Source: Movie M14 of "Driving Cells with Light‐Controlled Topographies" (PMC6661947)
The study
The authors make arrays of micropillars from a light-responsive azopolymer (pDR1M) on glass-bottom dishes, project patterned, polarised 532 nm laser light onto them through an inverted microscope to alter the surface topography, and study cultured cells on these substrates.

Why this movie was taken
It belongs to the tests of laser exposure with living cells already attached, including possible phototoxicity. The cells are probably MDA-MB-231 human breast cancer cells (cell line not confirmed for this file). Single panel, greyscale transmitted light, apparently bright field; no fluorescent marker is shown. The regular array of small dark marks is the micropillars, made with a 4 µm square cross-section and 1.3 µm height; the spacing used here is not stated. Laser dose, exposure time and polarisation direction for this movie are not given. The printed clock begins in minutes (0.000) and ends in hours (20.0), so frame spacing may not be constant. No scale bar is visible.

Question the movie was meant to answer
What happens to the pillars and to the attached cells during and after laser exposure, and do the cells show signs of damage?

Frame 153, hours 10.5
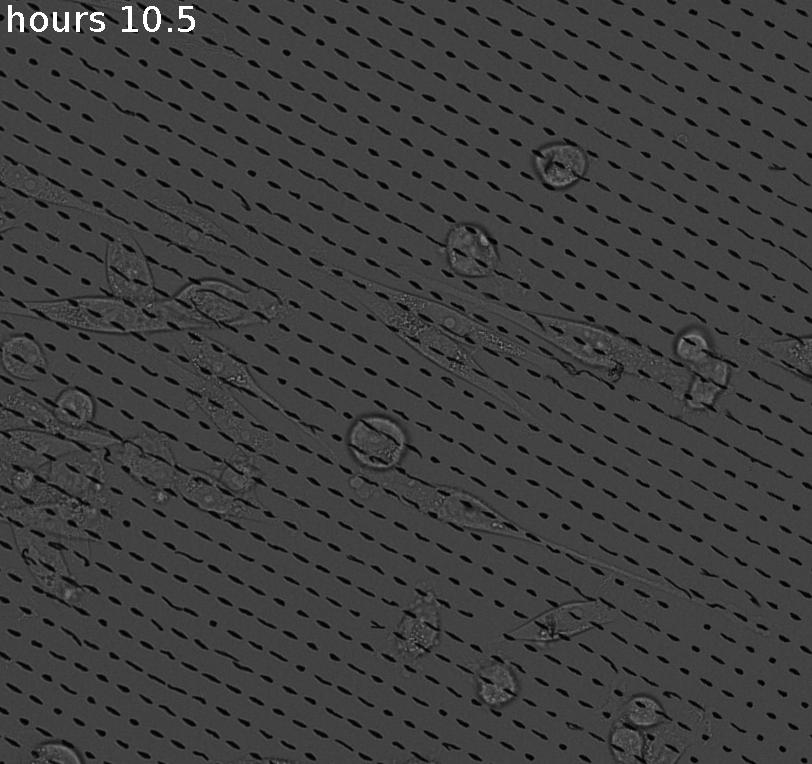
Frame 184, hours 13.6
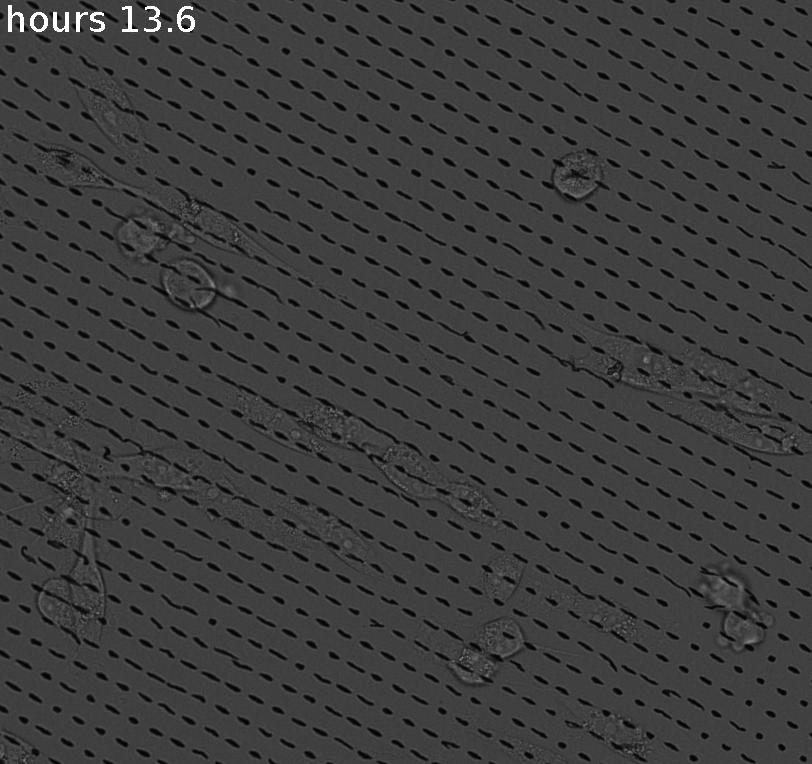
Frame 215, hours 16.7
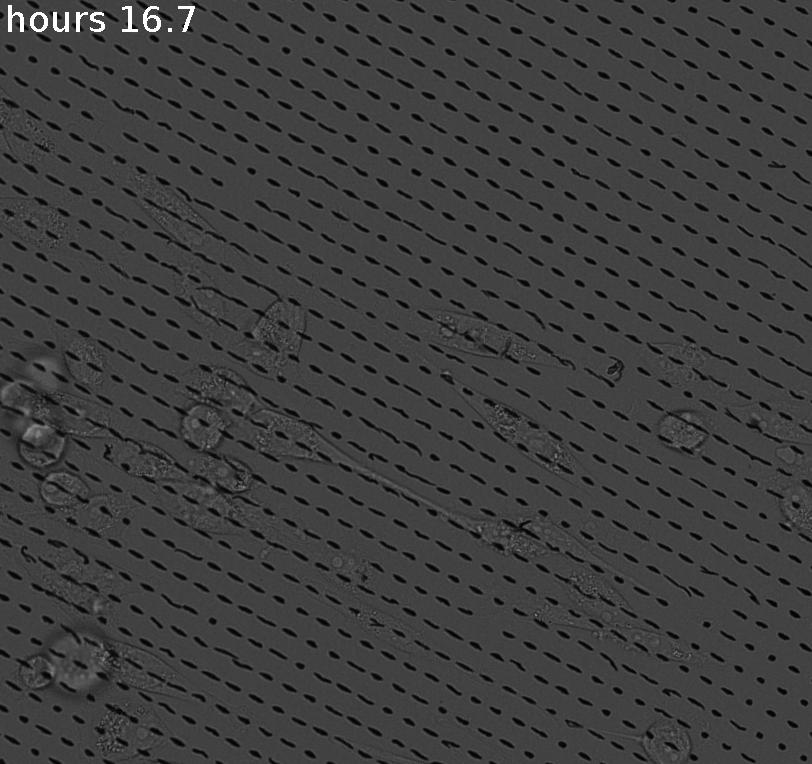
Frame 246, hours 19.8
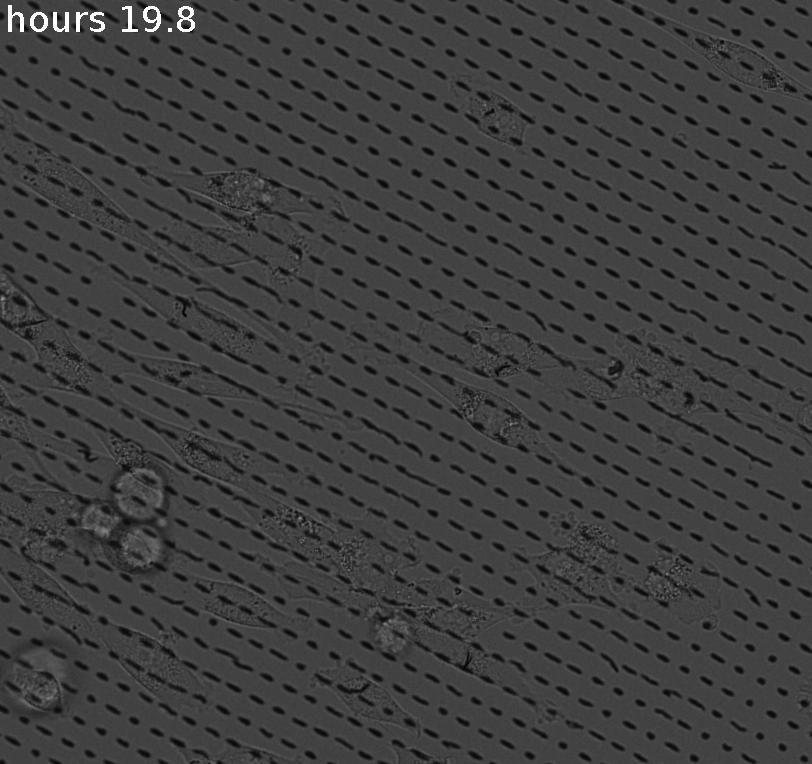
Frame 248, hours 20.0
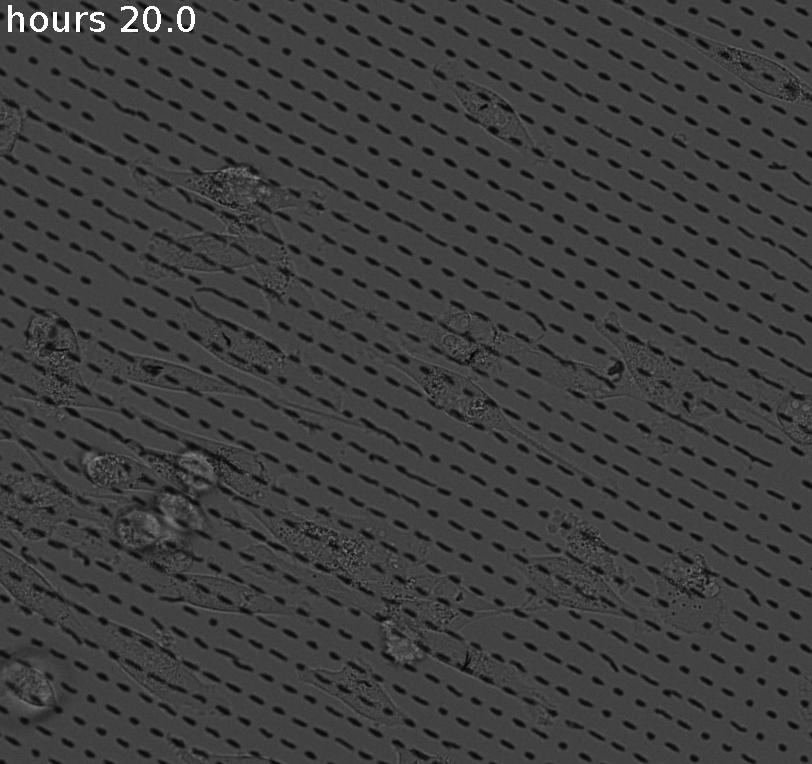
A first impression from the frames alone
Late crawling cells appear to carry black, pillar-dark fragments: possible uptake or peeling of azopolymer. From about 12 hours several cells show irregular marks as dark as the polymer streaks but off the array and off its axis. At 19.8 hours a black squiggle sits at one end of a spindle. At 20.0 hours a dark hook lies inside the spindle at a shifted position, so it probably moves with the cell. The set streaks do not move, so this is not ordinary substrate seen through a cell. Inference: cells may pull off or engulf absorbing polymer, or collect dark debris from the opaque mass that crossed earlier. Uptake would matter for toxicity and for using these substrates long term. The notes do not mention it.

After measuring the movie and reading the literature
Crawling cells pull pillars loose and carry them
In this movie about 10 of some 900 light-reshaped plastic pillars came loose, wholly or in part, within 20 hours, mostly where a cell was touching, and two of them were followed as they moved off with the cell.

What is missing comes first. Nothing here tests whether the dark rods lie inside cells; no spectrum identifies them as azopolymer; no suitable undeformed control exists; and the exact rod named at 19.8-20.0 h was not traced to an empty site. The event repeats in only one of four testable movies.

The observation itself stands. With the array registered, the rod in the spindle below the hooked streak shifts over frames 242-248 while streaks stay still, and a neighbouring spindle carries a clump for 132 px. It also starts earlier than described: lumps sit in cells at hour 0.0, one cell carries a rod 253 px, about ten pillar spacings, in frames 98-130, and another body travels 308 px.

If cells take polymer, sites should empty. Ten of about 900 streaks are lost wholly or partly. A separate count from the original pillars rises from 6 to 13 empty of 849 and recovers eight of the ten. Two of the ten are followed: at frames 165-169 one streak stands up within a rounding cell and leaves with it, and from frame 197 another swings and moves off. A third is dragged and dropped; two more lift or turn before going. Five are seen only before and after.

Cell contact is likely but less clean than the mask suggests. The mask gives ten of ten within 4 px, against 27-39% of streaks, yet a moving rod may trigger it. By eye a cell body is on or touching in seven and beside in one; two losses have only a cell edge nearby. Some pillars may therefore loosen first and be swept up later.

In M7, six adjacent pillars disappear singly where cells keep passing. M8 shows none of 3053 and M10 none of about 2100; M9 flags are dimming; M11 could not be tested. A nucleus-proximity test in M7 gave no support, swamped by dimming. Local bonding may decide, and the little-deformed M7 pillars suggest laser exposure is not required.

So peeling and carrying is supported for this movie; engulfment and toxicity are not. The source paper, including Figures 1-3, S4 and S5, does not mention pillar loss. The nearest paper opened describes attempted phagocytosis of pillars that stay fixed; detachment and carriage are what remains new. Cells clearing loose particles is long known, so this is a new case of a known kind. Confocal sections using the dye's fluorescence would settle uptake.

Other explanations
1) Fixed substrate seen through cells: excluded for tracked rods, which move up to 308 px over a fixed array. <0.02.
2) Floating dark debris, including the opaque mass near 15 h: may add particles, but losses from frame 76 and rods from frame 48 precede it, and debris does not empty sites. As sole cause 0.04.
3) Cell granules or apoptotic fragments: do not empty sites; may explain weaker detections. As sole cause 0.02.
4) Pillars peeling by themselves and cells only sweeping up loose ones: not excluded. (381,555) and (396,632) fit it best, with no cell body over the streak; (200,242) and (558,355) fit it worst. As main cause 0.12.
5) Weakening by the laser versus poor bonding from soft printing: unresolved. The 6 pillars lost in M7 look little deformed and lie at the pattern edge, which argues against laser exposure being required. Lost streaks here are somewhat longer than retained ones (median 17.9 against 14.9 px, n=10 and 878), which leans the other way; not tested.
6) Drift, focus or display: neighbouring streaks are unchanged at each loss. <0.01.

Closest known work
Nearest opened: PMC5063751 (returned passages): MG-63 osteoblasts show attempted phagocytosis of surface-fixed 5 µm micropillars. Same: cells treating pillars like particles. Differs: those pillars stay fixed. What is left as new: pillars that come off (10 of about 900) and 2 followed travelling with the cell.
PMC12188518 (opened, returned passages): pDR1m pillars displaced by strong light, biocompatibility tested. Same polymer; differs: light, not cells, moves them.
Not opened, abstracts only: PMC5818059, PMC5617863 (attempted phagocytosis of micropillars); PMC7151610, PMC9355574, PMC11347283 (cells on azopolymer, or stability of azopolymer under imaging).
From general knowledge, not checked: phagokinetic track assays, where crawling cells clear and take up loosely attached gold particles.

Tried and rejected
First cell mask marked 66% of streaks as near a cell: uninformative. Its replacement first returned no output. Automatic loss times were too early and were re-read; the one for (605,715) was still wrong until a check. Small components at (437,127), (456,146) and (377,624) were dropped as cell features. The pre-exposure count failed at first and was redone: 4 of 849 sites empty at frames 38-45 and 6 early after hour 0.0; three sites, (688,583), (381,42) and (288,506), are empty from hour 0.0 onwards and may be losses in the unrecorded gap, but the alignment between the two parts sat at its search limit, so this is not claimed. Flagged M9 and most flagged M7 sites are dimming. Literature search: 7 keyword searches, which cannot prove absence.

